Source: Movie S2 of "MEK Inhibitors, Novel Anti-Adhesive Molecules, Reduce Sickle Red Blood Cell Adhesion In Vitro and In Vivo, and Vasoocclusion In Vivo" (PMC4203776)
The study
The author treats human sickle red blood cells outside the body with inhibitors of MEK1/2, the kinase that activates ERK1/2, and studies how the cells interact with endothelium in flow chambers and in living mice.

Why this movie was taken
It is the drug-treated condition of the in vivo experiment; separate movies show sham-treated sickle cells and normal human red cells. Anaesthetised female nude mice with a dorsal skin-fold window chamber received murine TNFα to induce inflammation. Four hours later, human sickle red cells, labelled with the fluorescent dye DiI, treated with the MEK inhibitor RDEA119 (100 nM, 1 h) and washed, were infused through the tail vein. Only the infused human cells are labelled; fast-moving labelled cells make vessels look grey. Intravital microscopy (10× and 20×) of subdermal venules and arterioles, greyscale. Clips from different locations and times are merged, so the view changes. No clock or scale bar is seen in the frames supplied; frame interval is not stated.

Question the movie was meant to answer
How do RDEA119-treated sickle red cells behave in inflamed vessels, and what is blood flow like there?

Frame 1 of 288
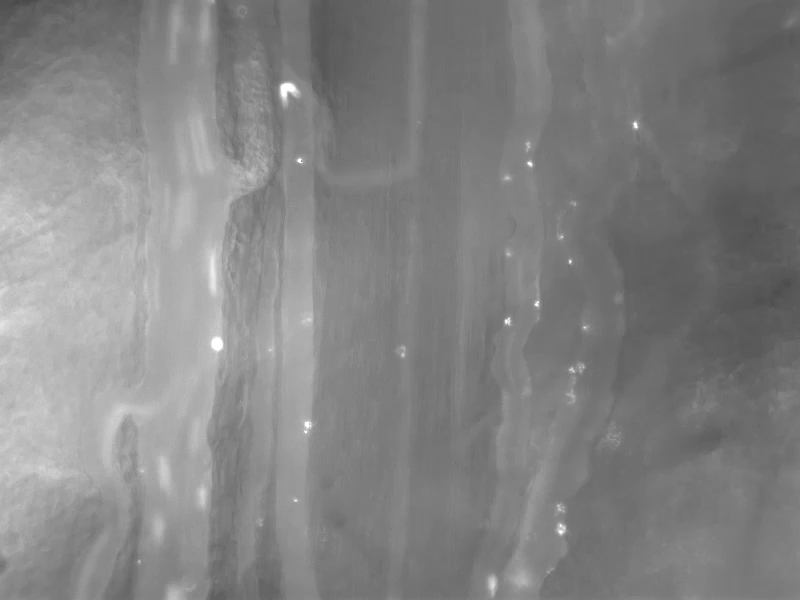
Subdermal venules and arterioles carry the mouse's own unlabelled blood together with infused human sickle red cells, which alone carry DiI. Normally red cells travel in the stream and barely touch the endothelium. TNFα is known to make endothelium display selectins, VCAM-1 and ICAM-1, while sickle cells carry adhesion receptors such as ICAM-4, whose phosphorylation downstream of overactive ERK1/2 has been linked to sticking (PMC3558407). Adhesion, chiefly in venules, can narrow the lumen, slow flow and trap more cells. Because RDEA119 was washed off before infusion, the test is whether blocking MEK1/2 in the red cells themselves leaves them less able to stick, even to inflamed vessels.

At this moment the large vessel, probably a venule from its width and joining side branch, is perfused: labelled cells smear into streaks along its axis during the exposure, and its lumen is diffusely grey, as expected when many pass quickly. The straight neighbouring vessel and its looping branch are grey too, so probably also flowing. Some cells appear arrested or slow: one sharp, round signal lies at the large vessel's wall, and compact spots dot the narrower, winding vessels. One frame cannot distinguish firm adhesion from slow rolling, and no vessel here looks packed with labelled cells.

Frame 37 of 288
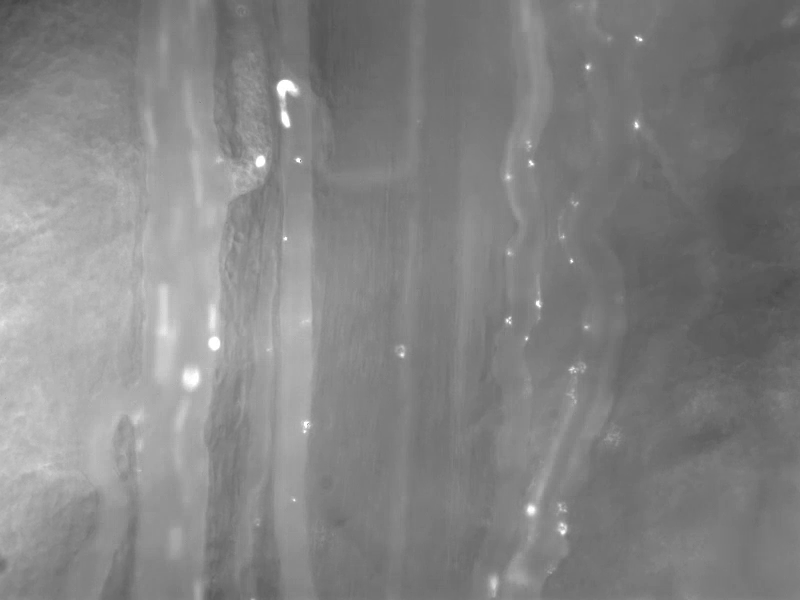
The RDEA119-treated cells mostly keep flowing, but a minority engage the inflamed endothelium, so adhesion is not abolished. In the large vessel, streaks replace one another around the round cell at its wall, which holds its place throughout and is therefore firmly arrested. Another compact signal arrives with the stream, then slows abruptly where the side branch enters. It then advances about ten times more slowly than the streaking cells, as in transient capture and rolling on short-lived bonds. A third cell behaves differently: it travels quickly along the wall, turns into the side recess and drops to a creep. The unlabelled mouse cells, visible there as texture, drift the same way at a similar pace. Sluggish local flow therefore explains its slowness without adhesion.

The narrow winding vessels are also perfused: long curved streaks pass the fixed spots. A few new compact signals appear there and stay, as does one at the straight vessel's wall, probably newly captured cells, although some spots could be fragments. A bright deposit, where the looping branch bends into a narrow vessel beside the straight one, gains a second spot just after a streak passes. This may be a cell caught on or leaving it. None of this visibly stops flow, probably because arrested cells remain too sparse to block the lumen.

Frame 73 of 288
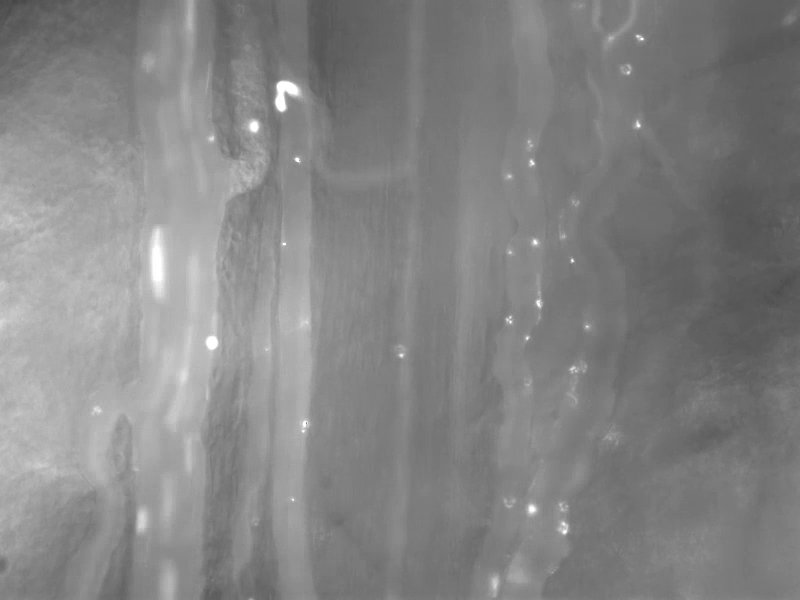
The RDEA119-treated cells' arrests remain sparse and some are reversible, so perfusion persists. The slow compact cell draws level with the fixed wall cell, then accelerates over a few frames and merges with the streaks, so its hold was temporary. The wall cell itself stays put. The cell in the side recess keeps drifting inward at a steady pace with the unlabelled cells around it, carried by sluggish local flow.

The side branch drains into the large vessel: a bright group can be followed through the branch, round the bend and along the trunk, which supports a venule. Capture continues here too. A small signal settles at the recess's lip and, late on, another at the bend of the side branch; both persist. The bright deposit loses its trailing spot at once, then gains a second lobe that stays, probably another cell caught there.

In the upper winding vessel, an elongated signal, perhaps one or several bent cells, lingers, enlarges as a streak reaches it and then moves off; a streak later outlines the nearby loop. That suggests transient lodging rather than lasting occlusion. New spots persist in the winding vessels, but no vessel visibly fills with stationary cells. Without the sham comparison, this sparseness cannot be credited to MEK inhibition.

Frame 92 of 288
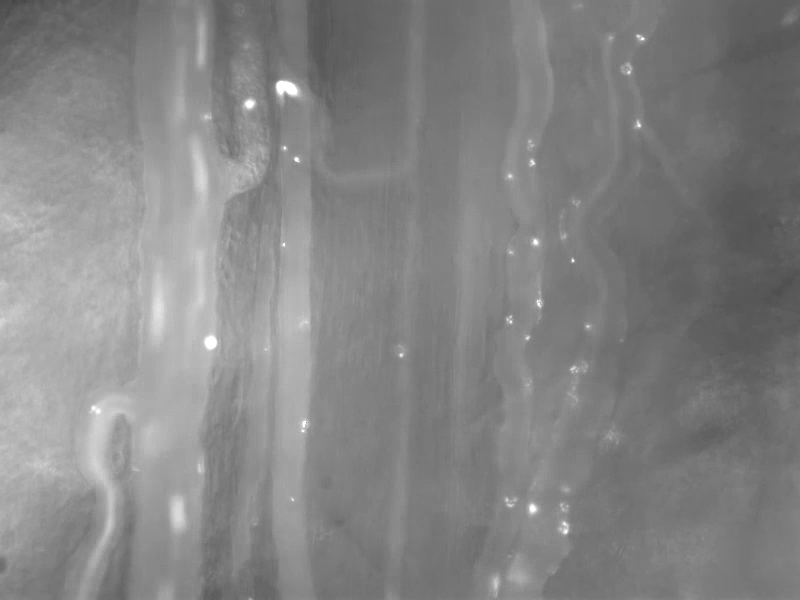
Flow continues past the arrested RDEA119-treated cells, and one cell, or small group, stops and restarts. A bright signal streaks up a winding vessel, halts for a moment beside already retained cells, then leaves as a long streak through the next bends. The pause could be a brief bond or a stiff cell catching in the narrow lumen; either way it neither stays nor seeds a plug.

Another site loses labelled material. The second lobe of the bright deposit disappears early in the interval while the main deposit stays, so it probably detached. Later, one continuous streak follows the looping branch past the deposit and into the narrow vessel beside the straight one, so the deposit at that bend leaves the channel open.

The side branch repeatedly carries cells into the large vessel, where their streaks bend and stay near the entry wall, as expected in laminar flow. The cell at the opposite wall remains fixed, and the recess cell still drifts inward.

The older spots in the winding vessels are largely unchanged, with no clear build-up. Stable attachment and continued perfusion thus coexist here, probably because the bound cells leave enough lumen free.

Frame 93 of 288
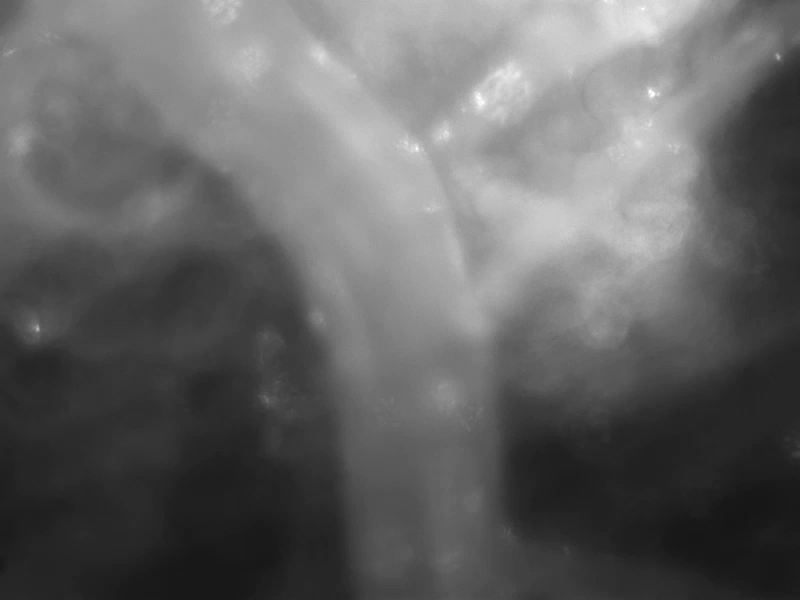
The movie cuts to another site, so nothing here developed from the vessels followed earlier, and their arrested cells should not be read as having detached. A wide vessel now runs through the tissue, with a narrower branch apparently meeting it at an acute fork. Its lumen is diffusely grey with no distinct streaks, which would fit RDEA119-treated cells passing too fast to resolve. One frame cannot prove flow, however, and light from out-of-focus layers could add to the grey.

Several compact or mottled signals lie along the wall near the fork and in the adjoining branch, where one patch is large enough to be a small cluster of cells. These are candidates for adhesion: in other vascular beds, flow near junctions is often slow or disturbed, giving bonds more time to form. Blurred cells at other depths could look similar. No labelled mass spans the wide lumen, so nothing yet indicates that it is blocked.

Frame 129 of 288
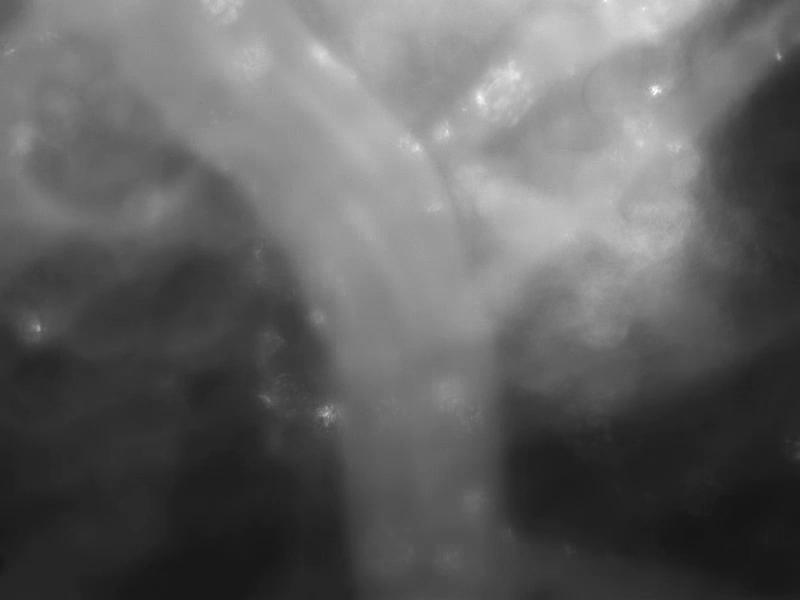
The wide vessel is perfused: broad, soft bands of labelled RDEA119-treated cells shift across its lumen and repeatedly replace one another, so the grey is not just out-of-focus haze, and the earlier doubt about flow weakens. Dense groups also travel down the fork's open branch toward the trunk in successive frames, and one rounds the fork into the trunk. The branch therefore drains inward, as a venular tributary does.

The compact signals along the wall near the fork and the mottled patch in the adjoining branch hold their places, so these cells are stably retained, without obvious growth of the patch. A diffuse streak briefly lines that branch on both sides of the patch, so labelled cells probably still get past it.

Just outside the trunk's opposite wall, a new signal appears early, then brightens and broadens progressively while staying put. Its neighbours do not sharpen equally, so refocusing alone is unlikely; probably one or more cells have collected in a small vessel alongside. Adhesion to endothelium and mechanical lodging in a narrow lumen both remain possible. Retention therefore continues locally, while the main vessel stays open.

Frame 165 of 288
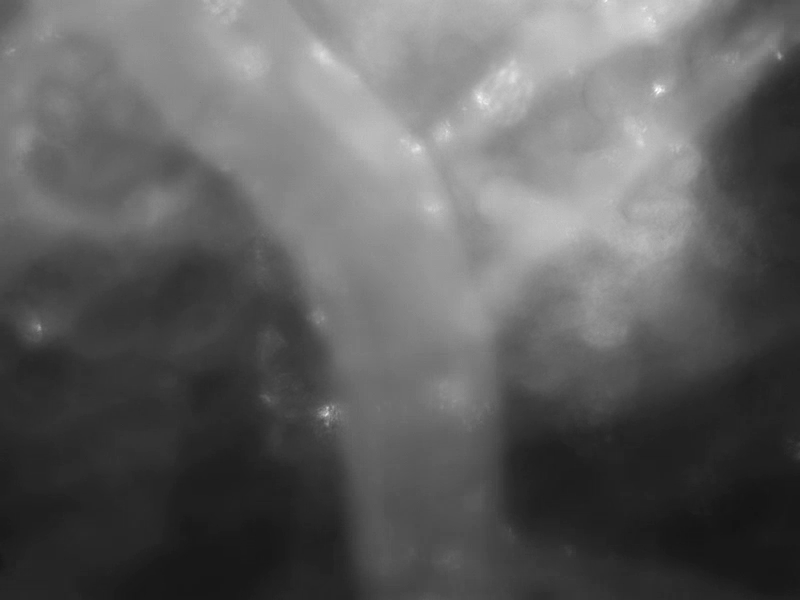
The site has reached a near-steady state: RDEA119-treated cells keep streaming through the wide vessel, while those already retained neither spread nor visibly wash away. Soft bands form and vanish along one wall, then the other, roughly parallel to the vessel, as expected when uneven groups of labelled cells travel in laminar streams. Two further dense groups run down the fork's open branch to the trunk, so the tributary keeps draining inward.

The wall signals, the signal beside the trunk and the mottled patch hold their places; the signal beside the trunk has almost stopped gaining light. One wall spot brightens at the end as a band passes, so overlapping light is likelier than new capture. Faint streaks repeatedly brighten the narrower branch on both sides of the patch, reaching its trunk end. Labelled cells therefore probably pass it, and complete obstruction there is unlikely, although part of the lumen could still be taken up.

Retained sickle cells can recruit leukocytes in other inflamed venules, but unlabelled mouse cells would be invisible here.

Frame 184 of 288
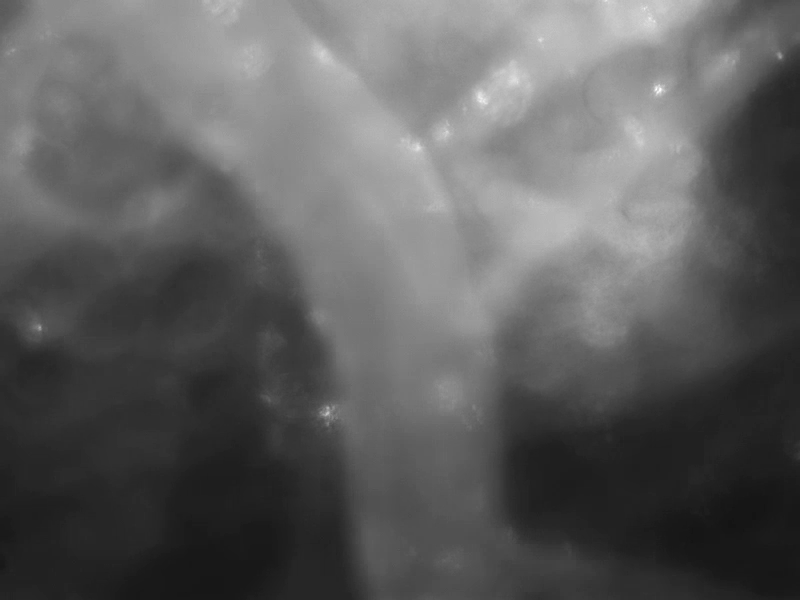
The fork's open branch drains into the wide vessel. A dense group of labelled RDEA119-treated cells first appears as a streak far out in the branch, brightens it nearer the fork, reaches its mouth, turns and then runs along the trunk's near wall before dispersing. Each step follows the last, so this is one group flowing inward, as in a venule collecting from a tributary. It stays beside the entry wall, as streams do in laminar flow.

The wall spot that brightened earlier dims again to a faint remnant in the same place, supporting overlapping light from passing cells over new capture. The other wall signals, the one beside the trunk and the mottled patch persist without clear growth. Retained cells therefore are not visibly seeding further accumulation here. No strong passage beside the patch stands out in this shorter stretch, which may simply mean that few labelled groups entered its branch.

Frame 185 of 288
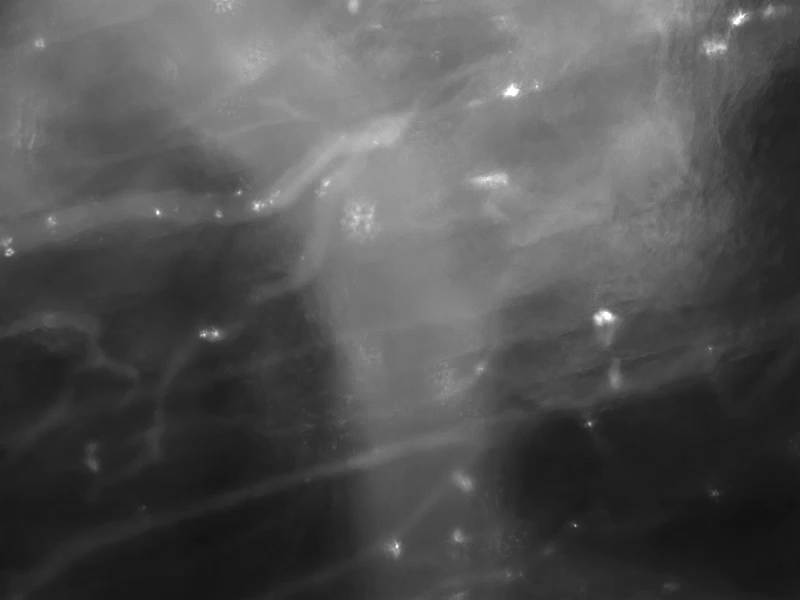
The tissue has a second, finer layer of vessels, and the movie jumps to it here. The wide vessel's blurred outline remains in the same position, so this is probably the same site at another depth. The retained signals from the previous plane are therefore out of focus, not shown to have detached, and some signals placed on the trunk's wall may have lain in vessels above or below it.

In this layer, narrow branching vessels are diffusely grey, consistent with labelled RDEA119-treated cells passing quickly, although one frame cannot prove flow. Compact signals sit singly or in small groups, several along one edge of the widest of these vessels, as expected of cells bound to its wall. Others lie in or near much finer vessels, where stiff sickle cells could lodge mechanically. MEK inhibition would not necessarily prevent that, because it targets adhesion rather than haemoglobin polymerisation. No long segment looks packed with labelled cells.

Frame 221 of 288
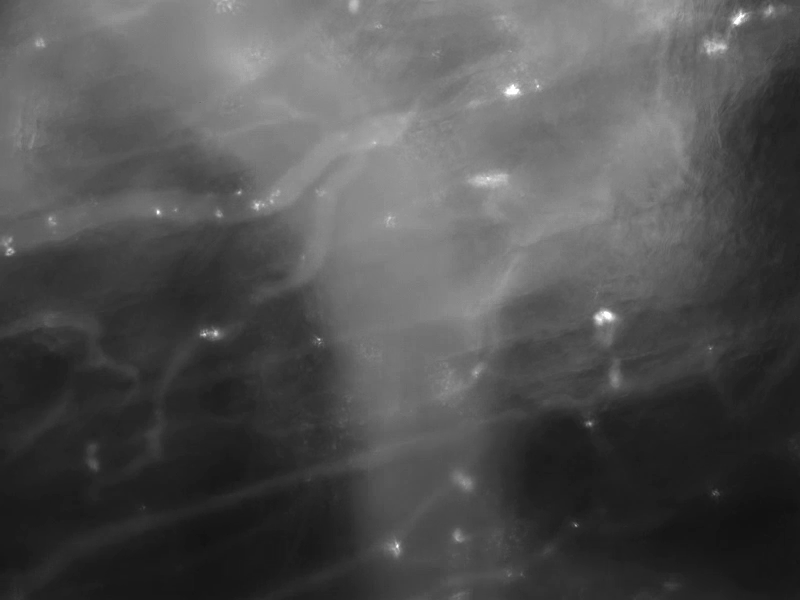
The finer network is perfused, settling the doubt left by the single frame: dense groups of RDEA119-treated cells pass as brief streaks along the widest fine vessel and the narrower vessel beneath it. In the widest one, successive groups start where it overlies the trunk and next appear farther out, so flow there runs away from that crossing. The streaks run past retained cells, and both lumens return to diffuse grey, so these cells do not block them.

Most cells along the vessel edge and in the finest vessels hold their places, as firmly bound or lodged cells would. Retention still turns over: a mottled signal overlying the trunk disappears early, probably by detaching or moving on, and one wall spot dims. At the trunk's edge, a cell or small group that had been stationary starts to edge along a fine vessel near the end, the first sign that its hold is giving way. Later a new spot appears beside the trunk and persists, suggesting fresh capture, while a small signal over the trunk at the end could be merely passing.

The mottling probably reflects defocus, so the patch earlier called a possible cluster may have been fewer cells at another depth.

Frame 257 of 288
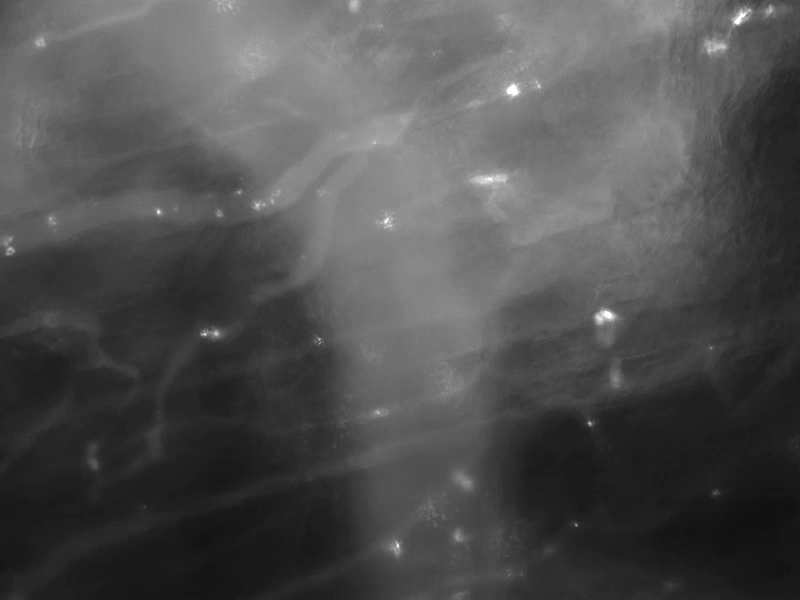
A retained RDEA119-treated cell, or small group, lets go and begins to travel very slowly. The signal that had been stationary at the trunk's edge creeps along a curved path across the trunk's blurred outline, probably in a fine vessel lying over or under it. Its progress is uneven: it advances, nearly stalls midway, moves on faster and then slows again. That stop-and-go motion, starting from a hold, suits rolling on short-lived bonds or a stiff cell squeezing through a narrow lumen better than smooth sluggish flow, although intermittent local flow could also explain it.

Another signal over the trunk sharpens early and then stays, so it is probably a newly arrested cell, though reorientation or a small depth change could brighten it. A mottled signal appears late near the lower fine vessels, too recently to call capture.

Most other retained cells hold their places. The paired fine vessels brighten and fade as labelled groups pass, and at the end a streak fills a small vessel up to a retained cell, so flow reaches these sites without visible build-up.

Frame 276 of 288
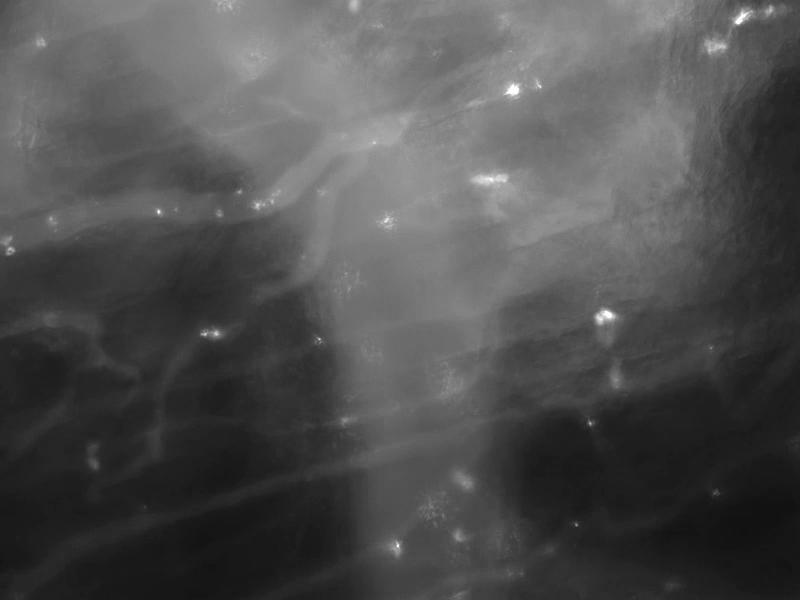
The slow RDEA119-treated cell, or small group, is still moving on in fits and starts. It barely advances at first, then creeps along its fine vessel to the trunk's opposite edge, where it has almost stopped again by the end. Such pauses suggest repeated weak holds, either short-lived bonds or tight spots in the lumen, rather than a steady drift; intermittent local flow remains possible.

Faster traffic continues around it. A labelled group brightens the paired fine vessels, and soon afterwards a streak runs along the widest one, mainly beside the wall opposite its bound cells; both vessels then fade. The bound cells hold their places and leave an open path. The small vessel that had filled up to a retained cell also clears early, so that cell probably does not seal it.

The mottled signal near the lower fine vessels persists, making retention there more likely. Another mottled signal appears over the trunk, first faint and then more distinct, perhaps a cell slowing down, but too recent to call capture.

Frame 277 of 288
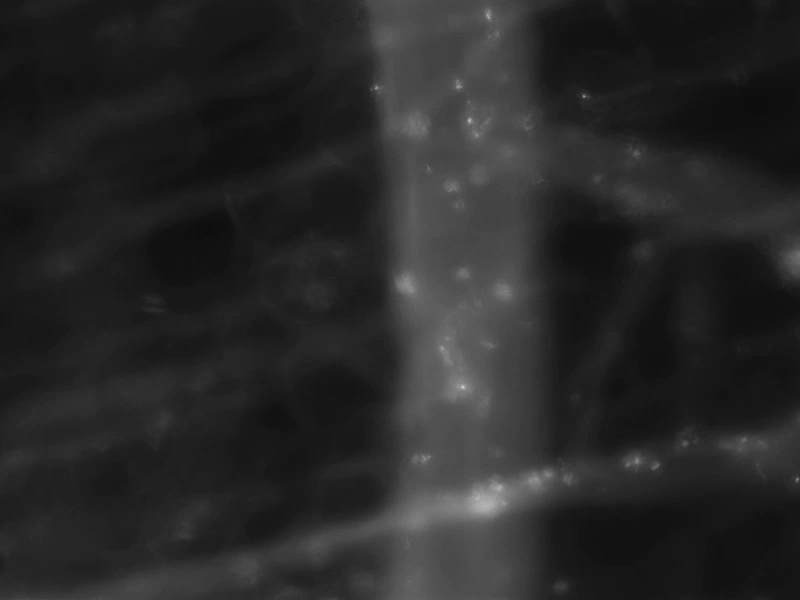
The movie cuts again, probably to a new site, so the slow cell and retained cells followed before have simply left view. Here compact signals from RDEA119-treated cells are not clearly more numerous in the whole field, but they concentrate over the wide vessel, far more densely than over the first site's large vessel. They lie singly and in loose groups, as cells bound to its near wall would. Others could sit in overlying vessels, or be moving slowly.

A narrower vessel crosses the trunk, and a row of signals lies along it, brightest at the crossing. There, light from both vessels may add up, so the brightness need not mean a large aggregate. The row follows the vessel, consistent with cells attached along its wall, and could narrow its lumen.

The trunk, side branch and crossing vessel are diffusely grey, suggesting labelled cells pass through them, but one frame proves neither flow nor arrest. Treatment evidently leaves retention uneven between vessels, if these cells prove stationary.

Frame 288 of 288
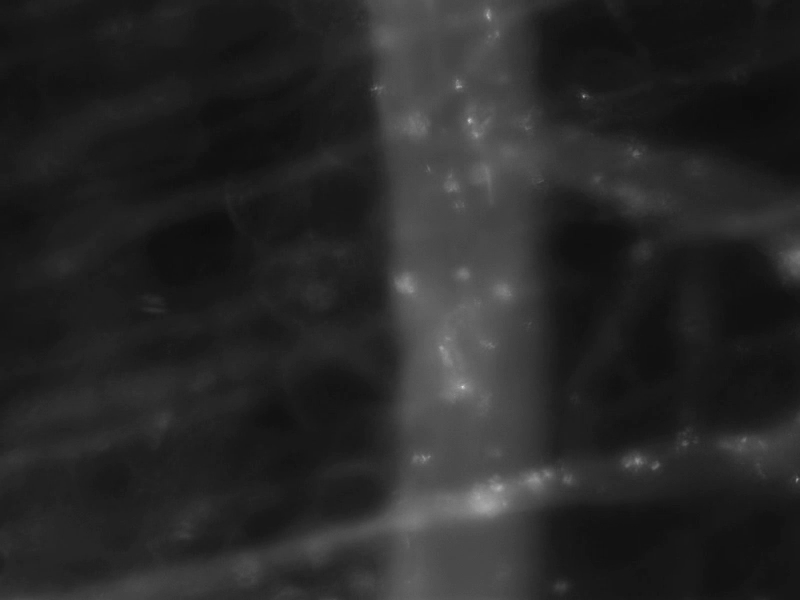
The RDEA119-treated cells seen at the cut are retained, yet the wide vessel stays perfused around them. Essentially all compact signals over the trunk, in the side branch and along the crossing vessel keep their places, so the earlier possibility that many were moving slowly is now unlikely, at least over this short clip. Throughout it, brief streaks run along the trunk between and beside the fixed cells and are replaced from view to view, showing fast transit; late ones are the sharpest. One fixed signal looks elongated for a moment and then regains its shape, probably because a passing cell overlapped it.

The crossing vessel is open too: bright streaks repeatedly run along it, one through nearly its whole visible length, passing its row of bound cells, and the row does not visibly grow. The side branch also brightens and fades as labelled groups pass. Some curved chains over the trunk could lie in fine overlying vessels, so adhesion and lodging remain unseparated.

Across the sampled sites, treatment leaves uneven retention without visible blockage of the larger vessels; attributing this to MEK inhibition requires the sham movie.

